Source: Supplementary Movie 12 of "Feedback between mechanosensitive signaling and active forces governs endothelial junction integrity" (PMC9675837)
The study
The authors combine a chemo-mechanical computer model with live imaging and electron microscopy of cultured human umbilical vein endothelial cells (HUVECs) to study how contacts between neighbouring cells are maintained, lost and re-formed, and how actomyosin contractility, actin polymerization and VE-cadherin bonds take part.

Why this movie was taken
It is an experimental test of model predictions about myosin and cadherin at cell-cell interfaces. GFP-VE-cadherin (green) marks the adhesion protein of adherens junctions; mScarlet-Myl9 (red) marks myosin light chain, a read-out of where myosin is. No drug treatment is mentioned for this movie. Single two-colour panel; the methods describe live HUVECs on collagen-coated glass, imaged by single-slice spinning-disk confocal. Red and green brightness differ between cells in the field. The printed clock runs from 0 to 111 min over 38 frames, about 3 min apart. Scale bar 10 µm.

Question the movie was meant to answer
How do the amount and position of VE-cadherin and myosin at a cell-cell interface change over time, and how do the two relate to each other and to the state of the contact?

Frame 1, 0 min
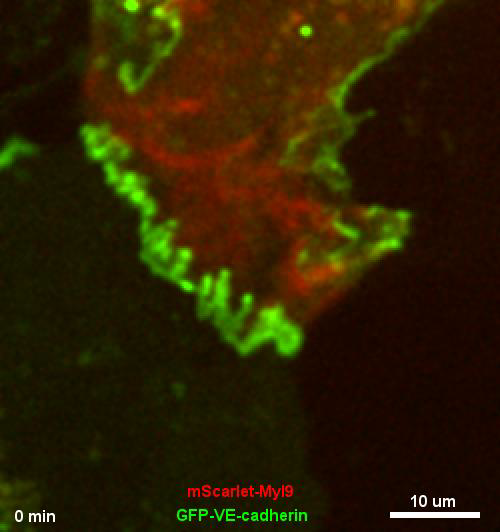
These endothelial cells are held together by adherens junctions, where VE-cadherin from one cell binds VE-cadherin from its neighbour and connects through catenins to each cell's actin. Actin polymerization pushes the membranes together and makes new contact. Myosin II tension can strengthen bonds under moderate load or pull the contact apart when it is high or uneven. The experiment asks which of these myosin does here, by following Myl9 and VE-cadherin at the same interface.

At the start, the Myl9-rich cell and its Myl9-poor neighbour share a continuous, VE-cadherin-rich contact about 35 µm long. The contact is serrated rather than straight: cadherin fingers a few micrometres long point into the Myl9-rich cell, suggesting folded or overlapping membranes, or junctions under pull from that side. One frame cannot separate these. Myosin is not concentrated along the contact; it forms curved bundles several micrometres behind it and a patch near the cell's protruding corner, so tension could reach the junction through actin not labelled here.

VE-cadherin is thinner along the cell's opposite border, perhaps because the dark neighbour there lacks GFP-VE-cadherin, so brightness alone does not prove weaker adhesion. Likewise, the lower-left cell's low Myl9 signal may reflect low reporter expression, not absent myosin.

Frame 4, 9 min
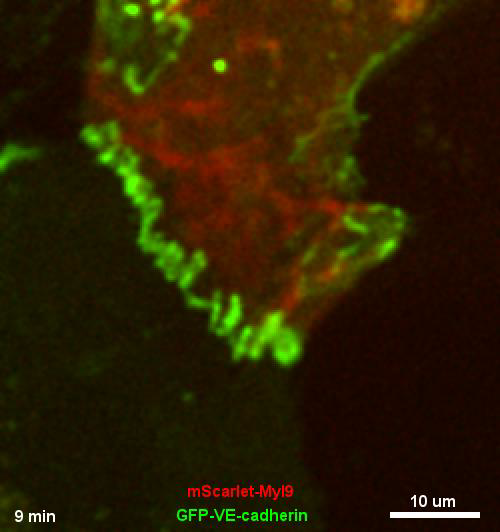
The two cells keep their adherens junction while reshaping it. VE-cadherin fingers in the middle and lower contact slide about 1.5–3 µm along the junction toward its lower end, the lower ones most, while that end itself moves under 1 µm. The serrations therefore crowd near the lower end, and thinner stretches are left between clusters. Broader VE-cadherin patches between the fingers resolve into narrow zigzags, which suggests that overlapping membranes are being drawn into folds, though a small focus change could contribute. Actin flow or sliding between the cells could carry the fingers, but actin is not labelled.

Myosin rearranges behind this intact contact. The curved Myl9 bundle becomes more diffuse, and the corner patch thins into a strand reaching toward the lower end of the junction by 6–9 min. That strand could focus tension there, but VE-cadherin remains abundant and no gap opens, so myosin close to a junction does not by itself mean loss of contact.

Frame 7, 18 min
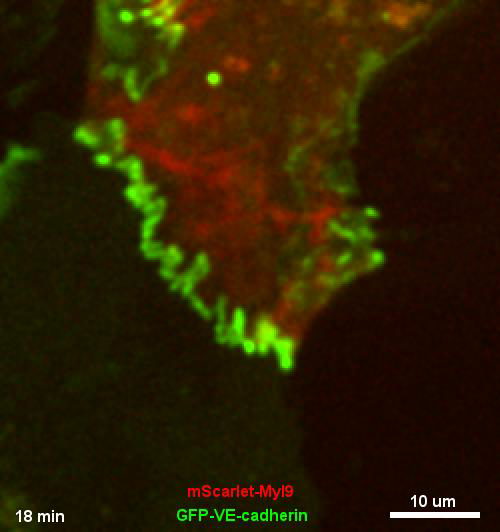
The Myl9-rich cell now pulls in its protruding corner while holding its junction with the Myl9-poor neighbour. The corner retracts about 3 µm, mostly after 12 min, leaving a faint thin thread beyond its edge, probably a retraction fibre. VE-cadherin there breaks from a nearly closed outline into separate clusters and knobs, and the border between corner and junction curves further inward. Myl9 stays in a bundle at the corner's base, so myosin contraction is a plausible cause, though reduced actin-driven protrusion or lost substrate adhesion could do the same.

The main junction stays continuous. Its fingers still slide toward the lower end, but only about 1 µm, less than half the distance of the first 9 min. At that end the rounded VE-cadherin loop narrows into a compact finger, and Myl9 overlaps more with the cadherin cluster beside it. This may be myosin coupling to the junction, or simply overlapping membranes. The same cell thus retracts one border and keeps another, consistent with the outcome of tension depending on local adhesion.

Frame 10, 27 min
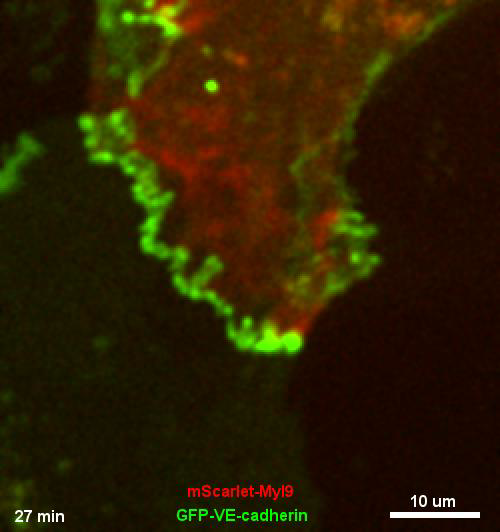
The lower end of the junction is compacting under what is probably a pull from the Myl9-rich cell. Its VE-cadherin finger, which reached about 2 µm beyond the neighbouring clusters, is drawn back step by step and rounds into a knob. The inward fingers beside it shorten, and separate clusters merge into a dense, bright plaque. Myl9 meanwhile becomes clearer along the curved border that ends at this plaque, placing myosin where it could pull on the junction's end. In other systems moderate tension promotes cadherin clustering, which would fit, but folded membrane packing together would also brighten the signal without new bonds.

The contact is not lost: a thin VE-cadherin line still links the plaque to the middle junction, where one long finger persists away from any Myl9 bundle. At the protruding corner, retraction has nearly stopped although Myl9 condenses into a short patch at its base as the strand crossing the cell fades. Local myosin therefore does not predict retraction by itself.

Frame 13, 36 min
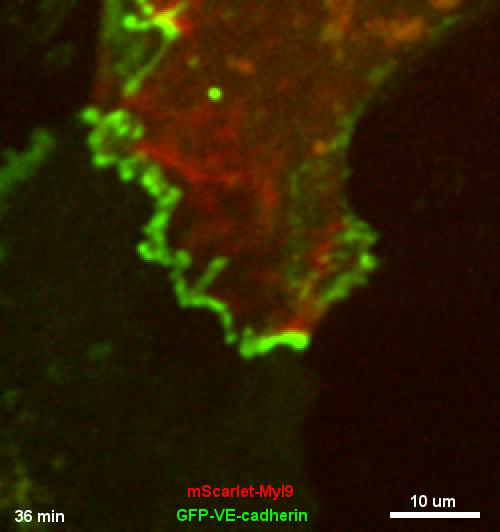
The lower junction is reorganizing from a chain of folds into a compact plaque that may be separating from the rest of the contact. The short VE-cadherin fingers there shorten and the knobs fuse into a smooth bar, which shifts about 1 µm away from the middle junction, toward the cell's outer border. This is net loss as well as packing: the bar covers about a third less area by 36 min, and VE-cadherin signal summed over the lower contact falls by about a fifth while the upper contact does not dim. The VE-cadherin line linking the bar to the middle junction bends into a step and, by 33 min, is nearly interrupted just beside the plaque. That break is under 1 µm and no opening between the cells is resolved, so it shows local cadherin thinning rather than proven loss of contact.

Myl9 lies along the plaque's inner face and up the curved border, but is sparse behind the thinning stretch. Tension there could be compacting the remaining cadherin, but sliding of cadherin from its neighbour cannot explain the overall loss; internalization or unfolding of membrane out of the focal plane could. Farther up, the Myl9 arc sharpens where it meets the junction, yet VE-cadherin stays continuous. The long middle finger becomes thinner and straighter, as if stretched. At the corner, the Myl9 patch breaks into a beaded strand without further clear retraction.

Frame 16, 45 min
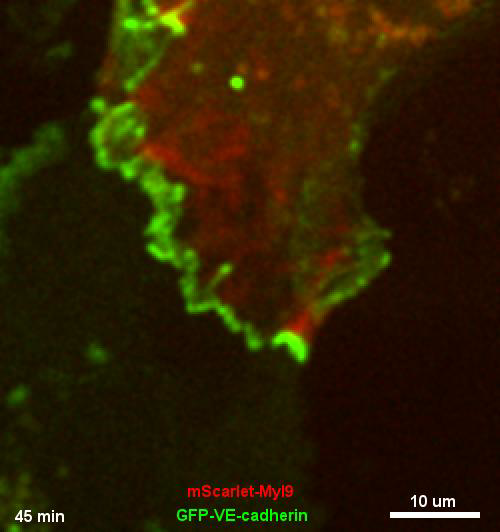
The dense VE-cadherin plaque at the lower end of the junction is splitting, and the half beside myosin is compacting. It thins near its middle by 42 min. By 45 min its inner part lies in line with the thin middle junction, separated by about 1 µm from a crescent roughly 4 µm long. The earlier break beside the plaque has largely closed, so the separation is within the plaque, not where I suggested.

Myl9 lies in a wedge directly against the crescent's inner face and stays sparse behind the thin side. Contraction could be compacting the crescent, but VE-cadherin signal summed over the lower contact falls by another fifth, so cadherin is mostly being lost or unfolded rather than moved from one half to the other. The upper contact does not lose signal, so bleaching does not account for this. The gap shows local cadherin loss, but whether the membranes have parted cannot be resolved.

Farther up, the zigzags thicken into a denser network where the Myl9 arc meets the junction, so myosin again accompanies retained cadherin. The Myl9-rich cell's outer border and protruding corner shift about 1 µm outward, so overall cell movement may add shear.

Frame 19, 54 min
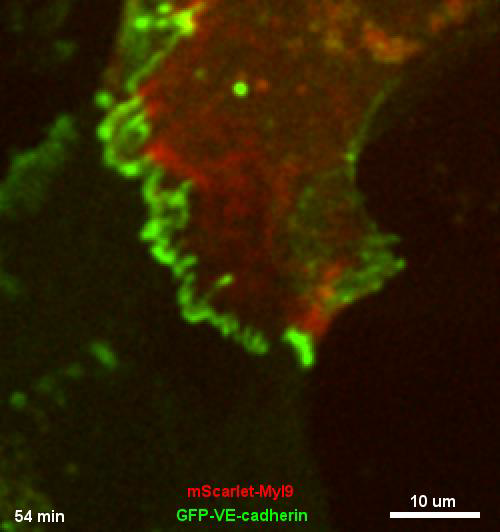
The lower junction stays split, and the cadherin-free stretch widens from about 1 to nearly 2 µm as the two sides behave differently. Beside Myl9, the VE-cadherin crescent straightens into a dense bar and turns toward the curved free border, where Myl9 thickens; this fits continued pull along that border. Across the gap, where Myl9 is sparse, the smooth VE-cadherin line broadens and by 51–54 min carries fine cross-ridges. It may be slack membrane buckling once freed from the plaque, or small actin-driven overlaps starting to rebuild contact. Whether the membranes have parted is still unclear.

Higher up, the Myl9 arc condenses against the junction while the VE-cadherin network opens into separate strands and nearly breaks beside the arc's tip. This weakens my earlier link between myosin and retained cadherin there: the same arc now accompanies thinning. The long middle finger persists, and the protruding corner advances 1–2 µm, partly with the whole cell.

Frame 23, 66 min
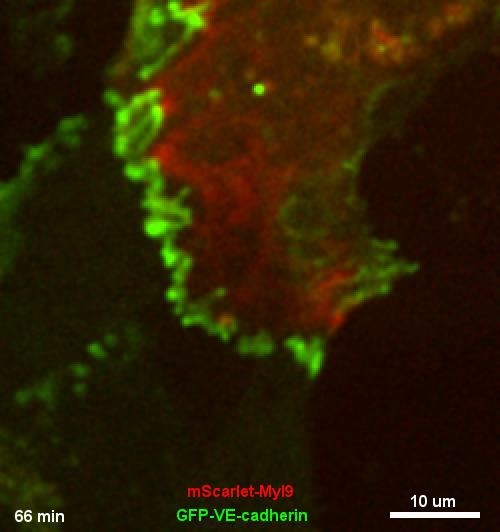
The lower junction loses its dense packing while Myl9 beside it declines. The VE-cadherin bar starts to loosen by 60 min, then spreads into dimmer knobs, while the Myl9 wedge dims after 57 min and withdraws 1–2 µm toward the protruding corner, splaying into strands. Packed membrane could be unfolding or cadherin clusters dispersing, but less Myl9 does not prove less tension, since force is not measured. Across the gap, the ridged VE-cadherin stretch condenses into a patch and separates from the middle junction by about 1 µm. The original gap narrows from about 2 to just over 1 µm, mainly by 66 min, so renewed contact is possible but not shown.

A compact spot carrying both Myl9 and VE-cadherin appears at 57 min about 4 µm out over the neighbour, tied to the ridged stretch by a thin VE-cadherin thread. It lies at the contact by 60 min and inside the Myl9-rich cell's outline by 63 min. It may be the tip of a protrusion drawn back, or membrane exchanged across the junction, as in the VE-cadherin trans-endocytosis described between endothelial cells [PMC3946293]; an unrelated vesicle is not excluded.

Higher up, the near-break beside the Myl9 arc closes through a VE-cadherin knob although Myl9 remains there, so myosin position alone predicts neither loss nor repair. The VE-cadherin loop above straightens into parallel strands, probably membrane folds under shear. The long middle finger dims and shortens by 1–2 µm.

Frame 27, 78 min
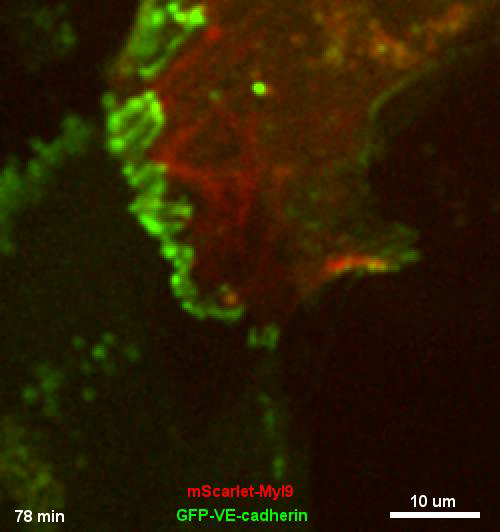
The two cells lose the outer end of their lower contact in an abrupt rupture, and both recoil. From 66 to 75 min the VE-cadherin plaque thins and splits into slanted strands, with the lower contact's summed signal down by about a third, and between 75 and 78 min it disappears. The Myl9-rich cell's border then lies up to about 6 µm back toward the protruding corner, leaving faint threads, probably retraction fibres. The neighbour's margin draws back about 2–3 µm, leaving a dim skirt, and carries a new row of VE-cadherin beads, perhaps cadherin left on its retracting membrane. Recoil on both sides within 3 min suggests that the weakened contact was still carrying tension, even though Myl9 beside it had dimmed.

Myl9 is a diffuse wedge before the break and a dense bundle along the recoiled edge only afterward. That bundle may be contraction finishing the retraction, or actomyosin compacted by recoil, so it cannot be called the trigger. Progressive cadherin loss before the break makes failing adhesion at least as good a candidate.

One small VE-cadherin patch persists, about 2 µm from the middle junction. Higher up, VE-cadherin stays dense beside the Myl9 arc, so the contact fails locally rather than unzipping throughout.

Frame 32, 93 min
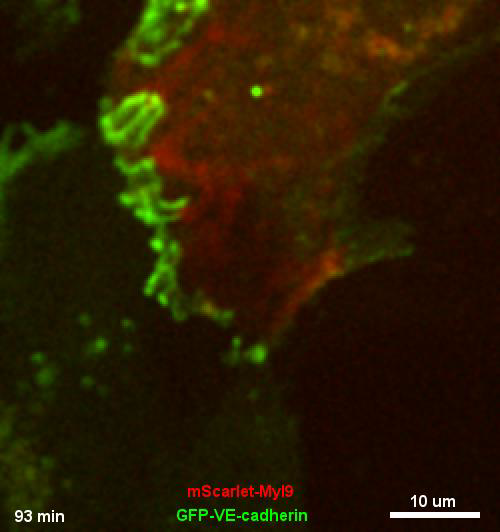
After the rupture, both cells remodel their new edges rather than retracting further. The neighbour spreads back over part of the strip it lost by 84 min, and its VE-cadherin beads fade, consistent with cadherin leaving its surface or the focal plane. The Myl9-rich cell pushes its edge out by up to 2 µm at 81 min, then draws this protrusion back by 93 min. Meanwhile the short Myl9 bundle near the protruding corner spreads into a thinner, concave cable reaching the surviving VE-cadherin patch. Such arcs commonly carry tension between adhesive anchors, so the patch may be an anchor here. Its strands compact into a bright spot with a short arm beside it, and its summed VE-cadherin roughly doubles, so contact is probably being strengthened. It shifts about 2 µm away from the cell body, so pull along the cable alone cannot explain its movement. Neighbour traction or actin protrusion could contribute.

The patch stays separated from the middle junction. Above this gap, the lower VE-cadherin border gradually bulges 2–3 µm toward the neighbour while its connecting line dims and fragments where Myl9 is sparse.

Higher up, cadherin persists beside the Myl9 arc as thinner, more distinct folds, so myosin again accompanies both an intact contact and a retracted edge.

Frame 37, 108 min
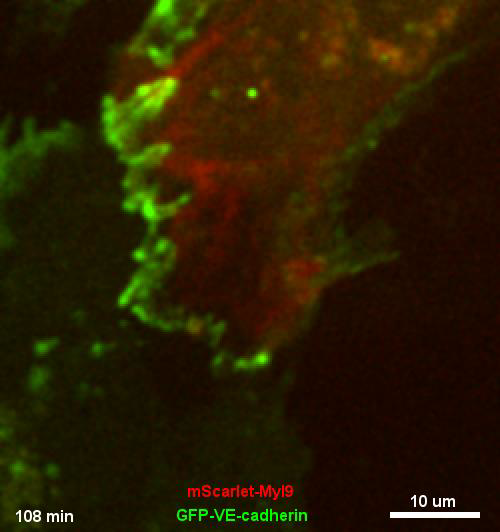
The Myl9-rich cell is now extending its surviving contact over the neighbour, and its recoiled edge fills outward. The lower VE-cadherin corner advances about 3 µm toward the neighbour, and the dim line beneath it fills into a nearly continuous border. The isolated patch gains about 60% in summed VE-cadherin and stretches from a spot into a bar pointing back toward this line. Its bright part is still about 2 µm from the line, but dim cadherin fragments lie between them, and the nearly cadherin-free gap narrows from about 1.4 to 0.6 µm. Meanwhile the edge moves out 1.5–2 µm by 99 min and becomes less concave, as the cable broadens into diffuse Myl9 and a patch at the corner's base. Lower edge tension would fit but is not measured. Actin-driven protrusion, unlabelled here, could drive both advances; in other HUVECs, Arp2/3-driven lamellipodia form where junctional cadherin is sparse and lay down new VE-cadherin [PMC5738342].

Higher up, a straight Myl9 bundle sharpens by 102 min and ends on VE-cadherin folds that lie along its axis. Their tips shift 1–2 µm inward as the separate folds merge into a dense plaque. This suggests a pull on membrane that stays attached: here more myosin accompanies retained cadherin. Between the upper folds and the lower border, however, the contact thins to a single VE-cadherin strand.

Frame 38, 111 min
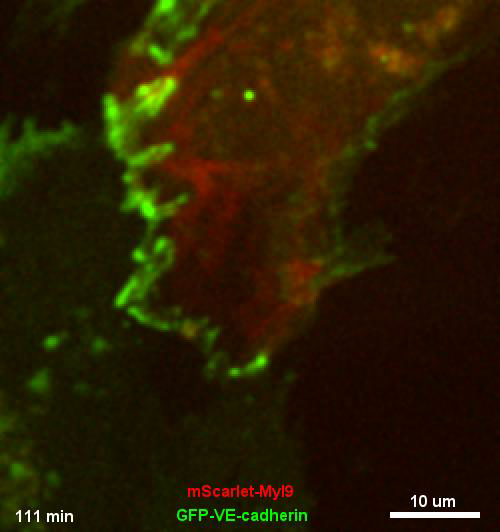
The Myl9-rich cell keeps pushing its surviving contact outward, with small changes that continue the last interval's trend. The lower VE-cadherin corner advances only slightly, and the bar-shaped patch tilts as its inner end shifts about 1 µm outward. The dim VE-cadherin fragments now join patch and border into a faint continuous line, still much weaker than the contact on either side. This may be contact re-forming by membrane protrusion, but the fragments could also be cadherin on a single cell's edge. Myl9 stays diffuse behind them, which would fit low local tension.

Higher up, the dense plaque separates into an inner cluster at the end of the Myl9 bundle and a bright outer border, with dimmer cadherin between; the contact remains.

Across the movie, myosin accompanied clustering, retention, thinning and a retracted edge. Its position alone did not predict the contact's fate. At the end that ruptured, VE-cadherin had been declining for about an hour, so failing adhesion, together with local protrusion, probably helps set the outcome.

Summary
Endothelial cells hold together through VE-cadherin bonds linked to actin; myosin can load those bonds, and actin-driven protrusion can rebuild contact. At 0 min a Myl9-rich cell and its Myl9-poor neighbour share a continuous, folded junction. By 27 min VE-cadherin at its lower end has packed into a dense plaque beside Myl9, probably under tension. From then on this end loses cadherin: its summed signal falls by nearly 40% between 27 and 54 min and by nearly half again by 75 min, while the upper contact does not dim. From 42 to 54 min the plaque splits: the side beside Myl9 stays dense, while a cadherin-poor gap widens to nearly 2 µm. The outer plaque loosens from 60 min as Myl9 beside it dims, and disappears between 75 and 78 min. Both cells then recoil, the Myl9-rich border by up to about 6 µm and the neighbour's by 2–3 µm, and Myl9 appears as a dense bundle along the former. By 93 min that bundle has become a cable reaching a surviving cadherin patch, then it turns diffuse. The patch's VE-cadherin rises about fourfold from 78 to 108 min, the surviving contact advances about 3 µm toward the neighbour from 93 to 108 min, and dim cadherin bridges the gap by 111 min. The upper junction remodels throughout but holds.

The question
The movie answers partly. VE-cadherin and myosin are locally related, but not in a fixed way. Myl9 lies beside packed cadherin at 27 min and beside a dense plaque next to a cadherin-poor gap at 54 min. It dims beside the failing plaque before the rupture, and at 78 min it is concentrated on the retracted edge, where cadherin is gone. At 111 min diffuse Myl9 accompanies probable rebuilding, yet sharp Myl9 bundles higher up end on retained cadherin. The most consistent local forerunner of rupture is VE-cadherin loss, not rising Myl9. This suggests that tension can compact or break contacts depending on local adhesion. Work in other systems supports both sides: myosin II supplies the pull that reinforces junctions, and in endothelial cells its activity is needed to accumulate VE-cadherin in new ones [PMC6756789]. Cause is not shown here: the dense edge bundle is seen only after rupture, force and actin are not measured, unequal reporter expression hides the neighbour's myosin, the brightest early cadherin is clipped, and membrane separation is not resolved.

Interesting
First, VE-cadherin fingers point mainly into the Myl9-rich cell, and by 111 min several upper ones lie in line with its Myl9 bundles. They may be neighbour membrane drawn in by one-sided pull; in HUVECs, junctions under unbalanced pulling move toward the cell that pulls [PMC4947187]. In a companion movie with the ROCK inhibitor Y27632, a serrated contact loses most of its fingers and broadens within about 10 min of the drug label appearing, which fits a need for contractility. Differently tagged cadherins in each cell, with local laser cutting of a bundle, would test it.

Second, the Myl9-poor cell's other junction, toward the upper-left cell, broadens unevenly from a narrow line at 0 min into a plaque about three to four times larger by 54–78 min, without visible Myl9. This resembles the plaques left where Arp2/3-driven lamellipodia overlap a neighbour [PMC5738342]. I am moderately confident of overlap; an actin or Arp2/3 label and Arp2/3 inhibition would test the drive.

Third, material may cross between the cells. A spot carrying Myl9 and VE-cadherin lies over the neighbour on a thin thread at 57 min, is inside the Myl9-rich cell's outline by 63 min and stays beside the lower contact. VE-cadherin puncta also multiply in the Myl9-poor cell, first in a row at 54–66 min, and beads line its recoiled margin after the rupture. Trans-endocytosis of VE-cadherin is known between endothelial cells [PMC3946293], but a withdrawn protrusion, internalized cadherin or focus could explain parts of this. Confidence is low; Z-stacks, surface-antibody uptake and endosome markers would distinguish these.

